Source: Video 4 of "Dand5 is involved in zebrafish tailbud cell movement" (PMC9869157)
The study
The authors film living zebrafish embryos to ask whether tailbud cells near Kupffer's vesicle (KV, the left-right organizer) behave alike on the left and right, and whether left-right signals affect them.

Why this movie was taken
To view the KV and nearby cells in 3D from several sides. It is a 3D reconstruction of two-photon z-stacks of a Tg(sox17:GFP) embryo without the dand5 mutation, starting at 10 somites. GFP (greyscale) labels KV cells and other tailbud cells the authors call NKSTCs, including a group posterior to the KV, the "posterior cluster"; endodermal cells can also be labelled. The yellow surface is the KV, outlined by hand in Imaris while it was open. Panels: dorsal view (left), left-side view (centre), right-side view (right). Scale bars 50 µm. Each panel carries a small clock; the clocks do not all agree, and panels may be blank at times. The frame interval is not stated for this movie (3 or 6 min in the methods).

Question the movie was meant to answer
How do the positions of the KV and the surrounding GFP-positive cells change relative to each other over time?

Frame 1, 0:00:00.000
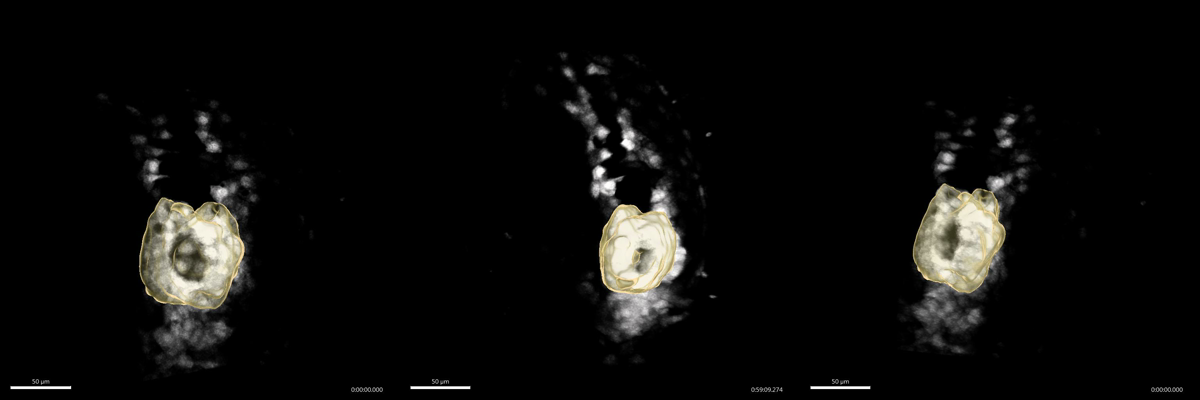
Kupffer's vesicle (KV) is the embryo's transient left-right organizer, a closed epithelium around a fluid-filled lumen. From other work, its cells descend mainly from sox17-expressing dorsal forerunner cells. Each bears a motile cilium, and together the cilia drive a leftward-biased flow that lowers dand5 on the left and frees Nodal signalling there. The KV later collapses, and its cells disperse into tailbud tissues as the axis elongates. This embryo lacks the dand5 mutation, so it should show how KV and neighbouring GFP-positive cells normally move relative to each other.

At 10 somites the KV is still open and intact: its GFP-positive cells form a bright ring, roughly 88 µm wide and 93 µm long with its outlined wall, around a darker core that is probably the lumen. The rounded cells seen within the core probably belong to the roof or floor. The posterior cluster lies directly against the KV's posterior edge and reaches about 50 µm behind it. Anteriorly, labelled cells are sparser and form two loose streams flanking an unlabelled midline, probably where the notochord lies; some may be endoderm. One anterior cell extends a pointed process toward the midline, suggesting motility. The left-side view's clock reads about 59 minutes, so this view probably starts from a later stage and should not be matched frame by frame with the others.

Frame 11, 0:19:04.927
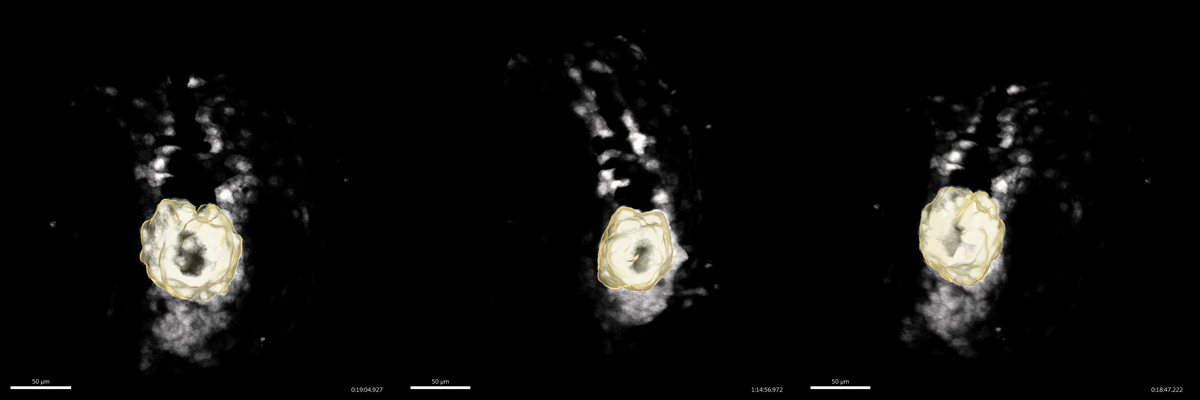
The KV stays open and keeps its neighbours, so this interval is mostly maintenance with perhaps the first slight shrinkage. In the dorsal view the unlabelled core shrinks from about 29 by 41 µm to 24 by 38 µm, and the same two rounded cells remain within it. KV cells may be thickening or shifting inward, but brighter GFP could also make the wall encroach on the core. The KV outline shortens from about 93 to 85 µm, but it does so mainly in one step and rebounds to about 90 µm in between, so redrawing of the hand-made surface explains much of it and it is not evidence of collapse.

The posterior cluster stays pressed against the KV and still reaches about 50 µm behind it, with no gap opening, so the two are so far probably carried along together as the tailbud extends. The anterior streams still flank the unlabelled midline. GFP brightens in most labelled cells, through reporter accumulation or imaging depth, making more of them visible.

The pointed anterior cell keeps its process and its distance from the KV. The tip reaches only a few micrometres farther, no more than brightening alone could produce, so my suggestion of motility remains untested.

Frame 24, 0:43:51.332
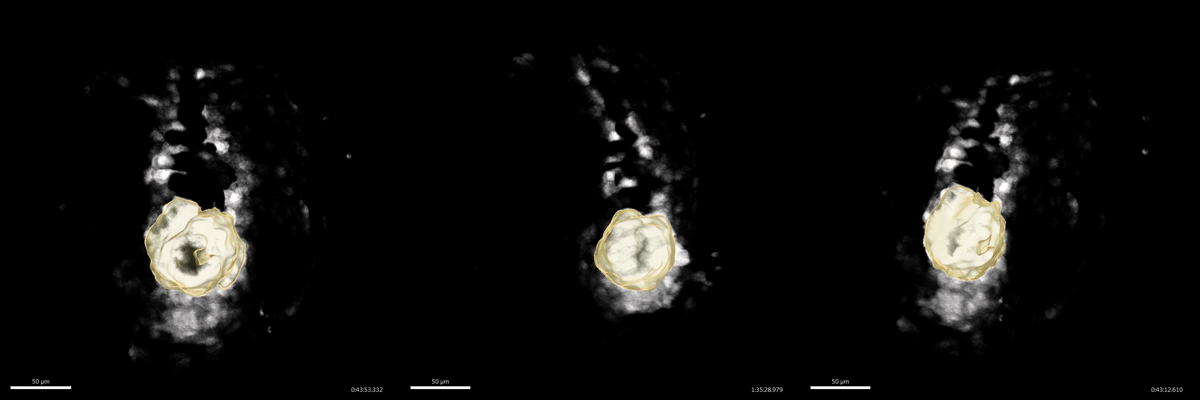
The KV remains an open organizer, but its wall appears to be closing in on the lumen from the anterior side. The unlabelled core shortens from about 38 to 25 µm along the body axis, with little change in width, and the two rounded cells lose their separate outlines as bright wall takes their place. The KV's outer size in dorsal view hardly changes, so its cells are probably thickening, repacking or bulging inward rather than dispersing. Brighter GFP or a shift in imaging depth could mimic this, and the new inner fold follows a hand-drawn surface, so I would not call it collapse.

The posterior cluster stays against the KV, and the nearest anterior cells keep their places beside it, so the neighbourhood still moves together. The pointed cell's process now reaches a few micrometres farther toward the midline while its body stays beside the KV, which restores some support for local protrusive activity, though not for migration.

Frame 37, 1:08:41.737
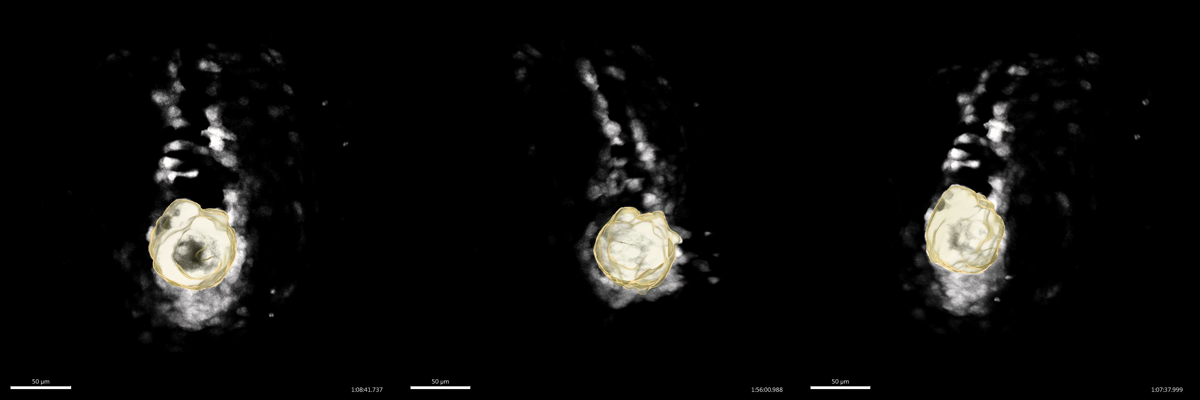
Kupffer's vesicle (KV) is now getting smaller while staying open, and it is beginning to close in on the far edge of the posterior cluster. In dorsal view its outlined width falls from about 83 to 71 µm and its length from about 82 to 74 µm. Part of the narrowing is an early step on the right flank, where bright GFP-positive cells come to lie outside the surface. They may be leaving the wall, or the hand-drawn boundary was simply moved inward. The slower shortening that follows fits gradual compaction or fluid loss better.

The unlabelled core is no smaller and looks slightly wider, so the anterior wall closure I described earlier was not sustained.

The labelled tissue behind the vesicle shortens from about 47 to 33 µm and becomes denser, although the shrinking outline should by itself expose more of it. The KV and the back of the cluster are therefore converging, either because the vesicle pushes tailward into the cluster or because cluster cells pack forward around it. The left half shortens first, from about 32 to 24 µm, while the right half hardly changes.

The pointed cell's process advances roughly 10 µm toward the midline and becomes thicker and blunt-ended, while nearby cells also elongate crosswise. This strengthens the case for active protrusion; medial migration remains possible.

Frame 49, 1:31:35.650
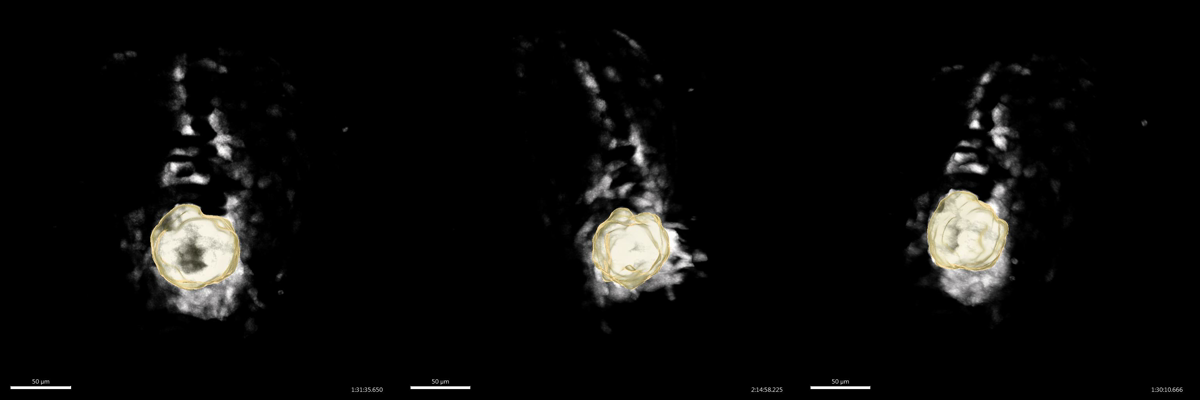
Kupffer's vesicle is still open, but it is now compacting mainly along the body axis. Its outlined length falls by about 5 µm in the dorsal and right-side views, and the left-side outline shrinks too, while dorsal width holds near 72 µm. The earlier narrowing has not continued, so that step says little about cells leaving the right flank. The unlabelled core looks narrower, which fits a shrinking lumen, through fluid loss or wall repacking; much of this change is abrupt and accompanies new folds in the hand-drawn surface.

The posterior cluster stays attached but becomes shorter and uneven, thinning on the left and leaving its bulk toward the right. Its cells are probably rearranging rather than just being carried along.

The pointed cell gradually shifts several micrometres toward the midline, body as well as tip, and its process now curves with a neighbour around a dark gap. This favours medial migration over protrusion alone. The left stream also lies closer to the midline, so tissue convergence could contribute.

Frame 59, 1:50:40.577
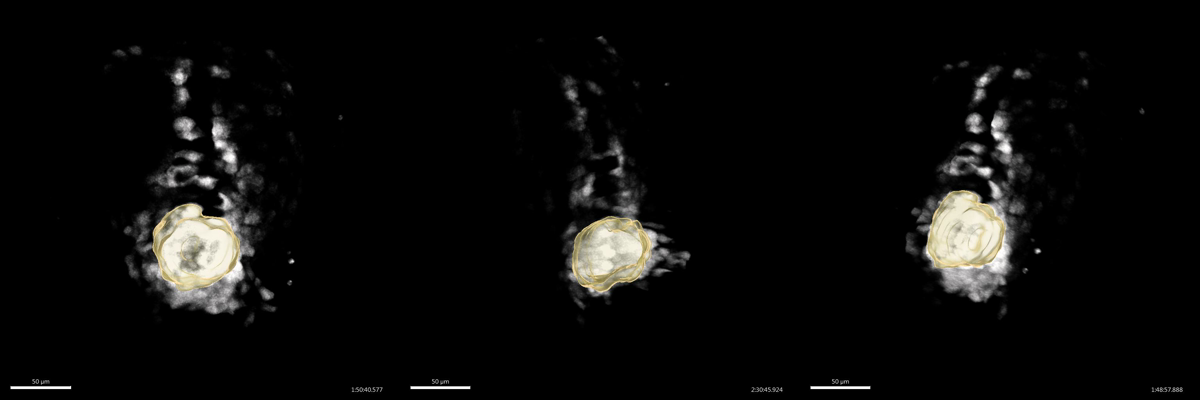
Kupffer's vesicle has paused its compaction but is still remodelling inside, while labelled cells gather along its left flank. Its dorsal outline stays near 72 by 70 µm and the right-side outline barely changes, while late in the interval the unlabelled core becomes smaller and patchier as labelled material appears across it, mainly from the right. The lumen is probably still narrowing as wall cells bulge or repack inward, though GFP in the roof or floor could also hide it. In the left-side view the vesicle becomes a few micrometres shorter and more oblique, but its boundary is redrawn in steps, so I trust this less.

Beside the vesicle's left wall, a column of separate rounded cells becomes clear, where only faint cells stood before; the brightly labelled area on that flank more than doubles while the right flank changes little. The posterior cluster stays attached but remains lopsided, about 15 µm deep on the left and 22 µm on the right, and a few cells stand apart at its right posterior margin. Because the cluster thinned on the left before this column appeared, left-sided cluster cells have probably moved round the vesicle's side, though brightening of cells already there could contribute and none was followed individually.

Anteriorly, the pointed cell and its neighbours now nearly enclose the dark gap, while the left stream breaks into rounder, separate cells. Local rearrangement explains this better than uniform medial migration.

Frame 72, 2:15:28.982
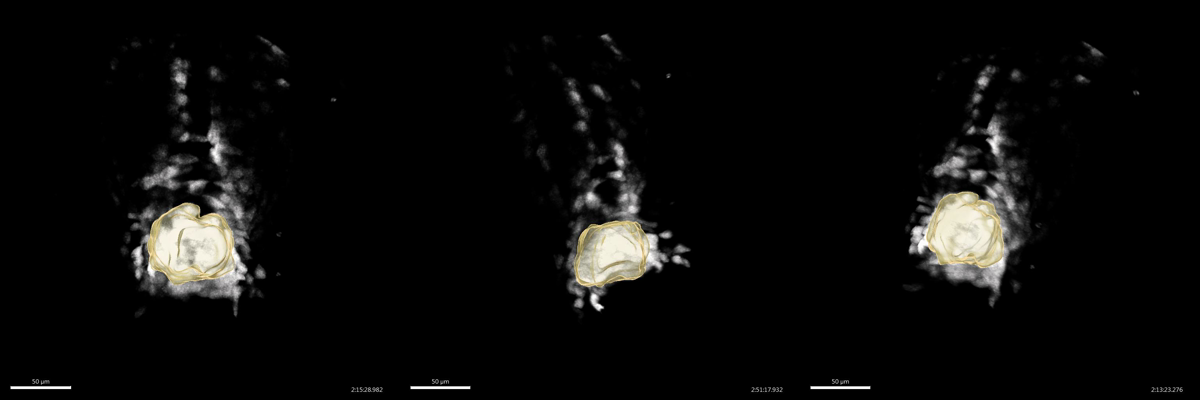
Kupffer's vesicle stays open and shrinks only slightly, while the cells around it reorganise more. Its dorsal outline shortens by about 3–5 µm at nearly constant width and becomes squarer. The right-side outline hardly changes, so slow compaction is possible, but hand redrawing could account for it. The remaining unlabelled core becomes fainter, consistent with continued lumen narrowing.

The posterior cluster flattens from a rounded mass into a broad, straight-edged band still touching the vesicle. At its right corner an elongated cell or process extends posteriorly. In the left-side view a bright, curved cell emerges beyond the vesicle, and bright cells gather at both posterior flanks. These changes favour neighbour rearrangement and local motility; whether any of these cells left the vesicle wall cannot be told.

Anteriorly, the ring around the dark gap breaks up, so that enclosure was transient. Farther forward, a thin bridge forms between the two streams and persists, probably protrusive contact across the midline, although overlap in depth could mimic it.

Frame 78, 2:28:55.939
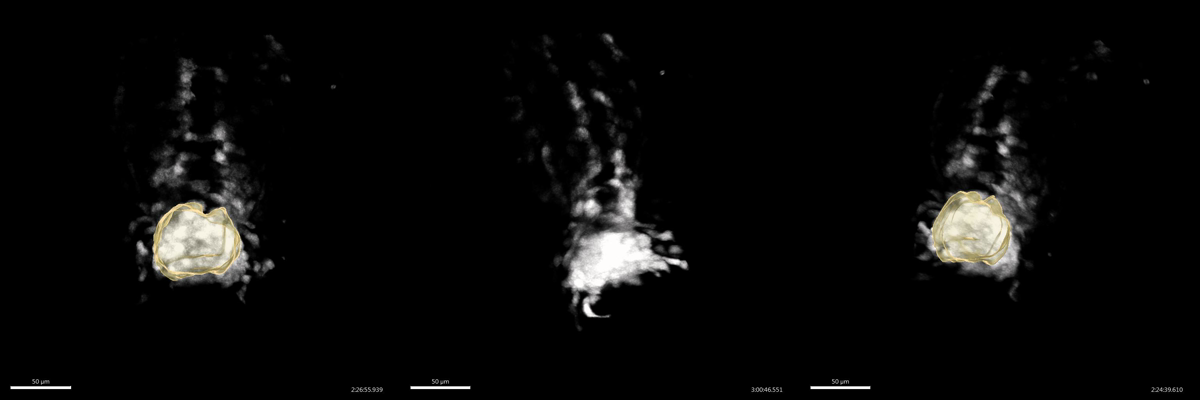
Kupffer's vesicle now reaches almost to the back of the posterior cluster. In dorsal view the labelled band behind it shrinks from about 12 µm deep to 2 µm on the left and 6 µm on the right, while the outlined vesicle keeps nearly the same size, so this is a change in relative position rather than vesicle growth. Overall GFP signal dims by about a fifth, which exaggerates the loss but is too little to explain it. What remains of the cluster lies mainly at the right posterior flank, and the process there now appears as a separate fragment. On the left flank, the bright clump resolves into sparser, slender cells. Cluster cells have probably been displaced to the vesicle's sides, or lie above or below it.

The left-side view, whose clock runs about half an hour ahead, now lacks the surface, suggesting that the authors no longer scored the vesicle as open at that later stage. The exposed GFP-positive cells form one compact mass with no visible lumen, though saturation or overlap could hide a remnant. From other work, the epithelial cells converge into the lumen at collapse and only afterwards become migratory and disperse (PMC12211557); here they have not yet scattered. In the same view, the curved posterior cell lengthens into a hook, supporting active shape change.

Anteriorly, the midline bridge persists, so it is more likely a stable contact than a fleeting protrusion.

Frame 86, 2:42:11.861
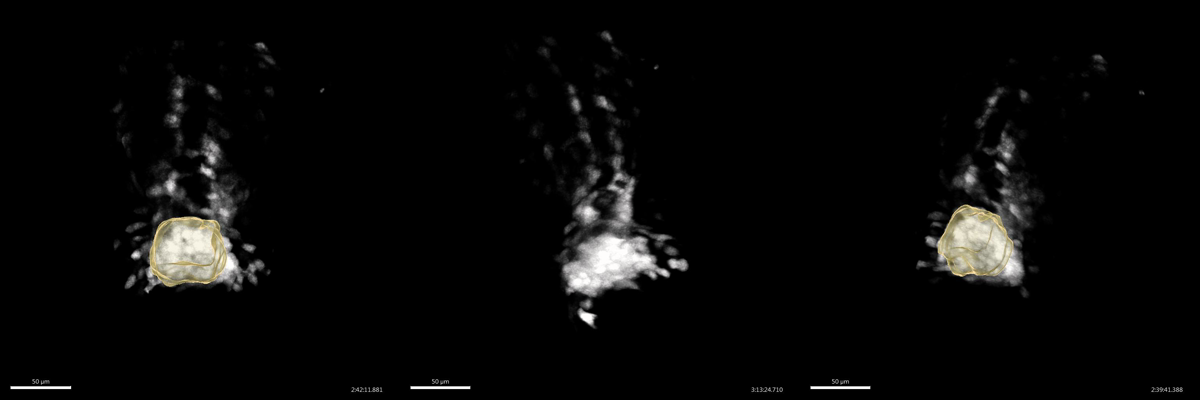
Kupffer's vesicle is compacting again. Its dorsal outline falls from about 71 by 63 µm to 62 by 57 µm, mostly early in the interval, with less change afterwards. The right-side outline also loses about an eighth of its area, so this is probably real shrinkage through fluid loss and wall repacking, although the redrawn surface may create the step. The interior is mottled GFP signal with no clear lumen.

Labelled cells now lie as separate, slender bodies on both flanks, while a bright clump hugs the right posterior wall and almost none of the posterior cluster shows behind the vesicle, although the shrinking outline should uncover more of it. The vesicle therefore sits at the posterior limit of the labelled cells, with former cluster cells probably at its sides. Some flank cells may instead have been uncovered by the shrinking boundary, so their origin is unproven. In the left-side view, rounded cells stand apart from the still coherent mass, supporting early loosening, and the hooked cell shortens into a compact wedge, consistent with retraction.

Anteriorly, the midline bridge thins and its left end separates, leaving a stub on the right. It lasted about half an hour, although general dimming could hide a remaining thin link. A slanting strand nearer the vesicle now crosses the midline, probably an elongated cell.

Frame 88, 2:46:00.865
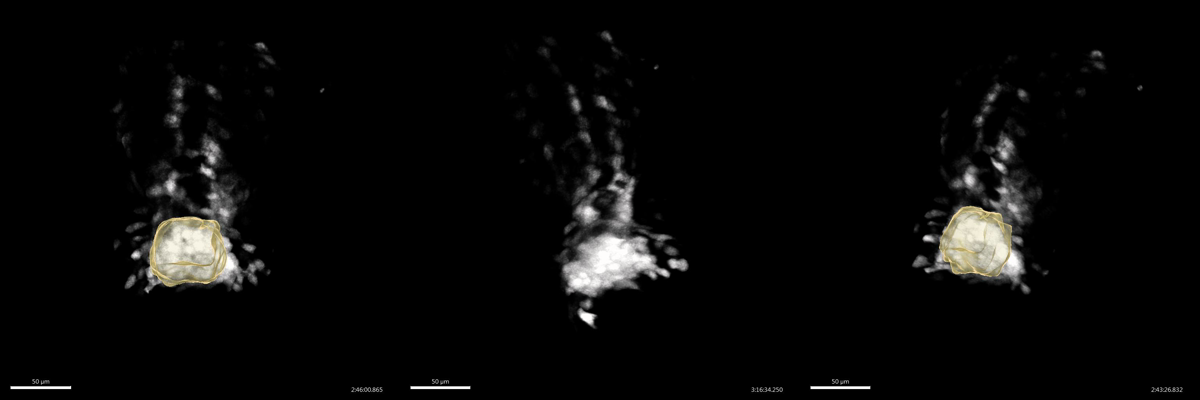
Kupffer's vesicle holds its smaller size, and the only visible activity is among the cells around it. Only the right-side view clearly advances. The dorsal and left-side views look essentially unchanged although their clocks move on 3–4 minutes, so they probably repeat a time point and say nothing about stasis. In the right-side view the outline becomes squarer but stays within about 2 µm of its former size, near 60 by 58 µm, so shrinkage has not measurably continued.

On the left flank, the elongated cell at the posterior corner now appears as a broad body beside a slender one, and more faint cells stand clear of the wall, mostly elongated outward from it. At the right posterior corner, a thin process extends behind the bright clump. This fits continued loosening and local motility, but signal also brightens across this view, so some cells may simply have become visible rather than newly separated.

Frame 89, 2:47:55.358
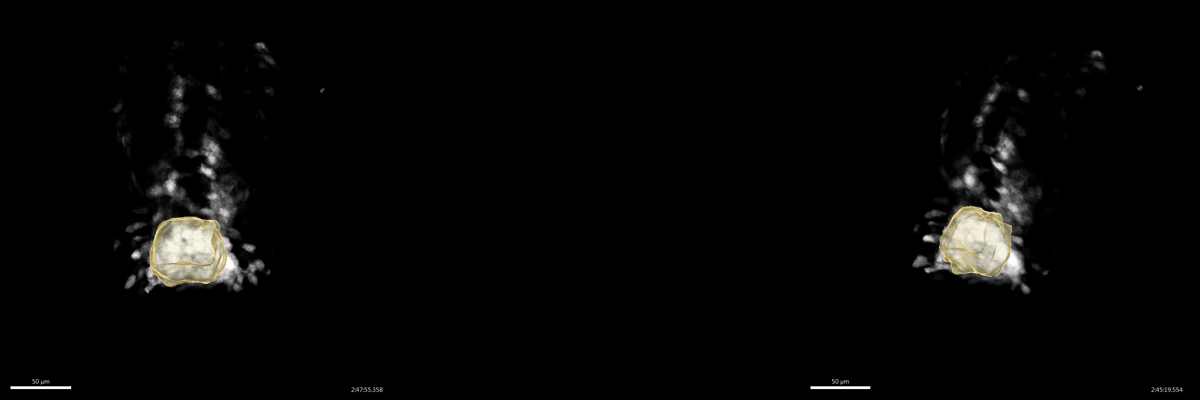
Kupffer's vesicle and its neighbours show no measurable change in the two views that remain. The outlined vesicle keeps its size, the bright clump still hugs its right posterior wall, and the slender cells on both flanks hold their positions. Because the clocks advance by less than two minutes, shorter than either imaging interval in the methods, these views probably repeat the same time point, so this is not evidence that compaction or cell movement has stopped.

The left-side view goes blank all at once, bright vesicle cells and faint anterior cells alike, while the other views keep their signal. That means its sequence has ended; the cells have not died, dispersed or lost GFP. Its last image, about half an hour ahead by its own clock, therefore remains the latest state seen: a coherent GFP-positive mass without a scored open vesicle, with only some cells standing apart. The movie so far shows loosening around the vesicle, but not full dispersal of its cells.

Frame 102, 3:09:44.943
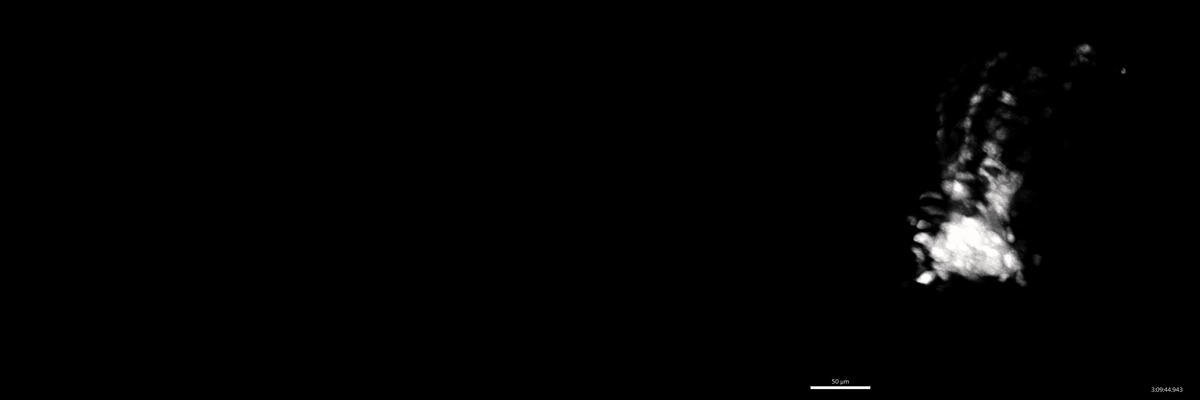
Kupffer's vesicle appears to reach the end of its open phase. Its dorsal outline stays near 61 by 53 µm until about 2:59, then is absent by 3:01; the right-side outline is gone by 3:00. The left-side outline was also lost at about 3:01 on its own clock, so the three clocks agree on the moment and the left-side panel simply ran ahead. The vesicle is dropped from scoring while still sizeable, so the disappearance marks the authors' call, not sudden rupture. The uncovered GFP-positive cells form a dense mass, broad posteriorly and tapered anteriorly, with no clear lumen, probably collapsed wall packed with flank and cluster cells, though saturation could hide a remnant.

Its edges keep loosening. At the left posterior corner a cell lengthens and bends away from the mass by 2:56. At this clock time the left-side view showed its hooked cell in the same place, so these are probably the same cell. Right-flank cells trail thin processes back toward the mass, suggesting outward motility or retained contacts. Most cells still cohere in the right-side view, the only one left once the dorsal sequence ends.

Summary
Kupffer's vesicle (KV) is a transient epithelium around fluid. From other work, its cilia drive a left-right flow, after which it collapses and its cells become migratory and join tailbud tissues (PMC12211557). This movie shows the vesicle compacting while it closes in on, and apparently passes into, the posterior cluster. At 0:00 the KV is about 88 by 93 µm with a dark core, probably lumen, and the cluster reaches some 50 µm behind it. By 1:09 the outline is about 71 by 74 µm and the cluster is shorter and denser. The cluster's left half shortens first, and a column of cells appears beside the KV's left wall by about 1:50. After that the core fades while the outline changes little. By 2:15 the cluster is a shallow band; by about 2:27 almost none shows behind the KV, and separate, slender cells flank it on both sides. The vesicle then shrinks again, to 62 by 57 µm by 2:42. The authors' surface ends at 3:00–3:01 on all three clocks, leaving a dense GFP-positive mass with loose edges. Anterior cells meanwhile extend and break contacts across the midline. Full dispersal is not seen.

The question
Largely answered for relative position. Labelled tissue behind the KV shortens from about 50 µm (0:00) to 33 µm (1:09) and 13 µm (2:15), and is almost gone by 2:27, although the shrinking KV should expose more of it. The KV ends at the posterior limit of the labelled cells, with others beside it, and the right-side view shows the same. This is best read as the KV moving tailward through the cluster, whose cells end up at its sides. Two observations support that direction. The nearest anterior cells keep their distance from the KV for the first two hours, so it is not simply leaving them behind. Against one outlying labelled spot, the KV shifts tailward by roughly 75 µm between 0:08 and 2:14 and the cluster's far end by only about 25 µm. The spot's depth is unknown and its own tissue may move, so this is support, not proof. In the paper's companion dorsal time-lapse, probably of the same embryo, the KV also moves tailward in the field while the cluster's far edge moves slightly forward, so both may contribute. No cell is tracked here, so which flank cells came from the cluster, and whether any pass above or below the KV, is not shown. Hand-drawn surfaces, a temporary GFP dimming around 2:25–2:40 and a single embryo also limit the answer. The left-side view runs 30–60 minutes ahead of the others, so panels should be matched by clock, not by frame.

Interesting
1. The posterior cluster empties from the left first: equal on both sides at 0:44 (about 32 µm deep), it is 14 µm on the left and 27 µm on the right at 1:32, and nearly equal again by 2:15. Cells become conspicuous on the left flank between 1:32 and 1:50. Left cluster cells may set off round the KV earlier, or the KV may meet the cluster slightly off-centre. Confidence is moderate for the asymmetry, which both dorsal and right-side views show, and low for its cause. In the paper's dand5 mutant movie, cells are seen on both sides of the cluster, but it is a single embryo filmed for 40 minutes. Tracking photoconverted left and right cells in many embryos, including dand5 mutants, would test it.

2. The dark core fades from 1:50 to 2:15 while the outer outline changes little. Wall cells may thicken or bulge inward before the vesicle shrinks much; other work describes wall cells converging into the lumen at about 14 somites (PMC12211557). Confidence is low to moderate, because brighter GFP could hide lumen. A membrane or apical-junction marker with lumen dye would separate wall thickening from fluid loss; blocking CFTR would test the role of fluid.

3. Labelled cells anterior to the KV make changing crosswise contacts: a process advances about 10 µm by 1:09, and a later midline bridge forms by about 2:08, is interrupted at 2:42, and is spanned by signal again briefly at 2:50. They may be exploring or pulling across the midline. Confidence is moderate for shape change and low for function. Mosaic membrane and actin labelling, then laser cutting of bridges, would test this.

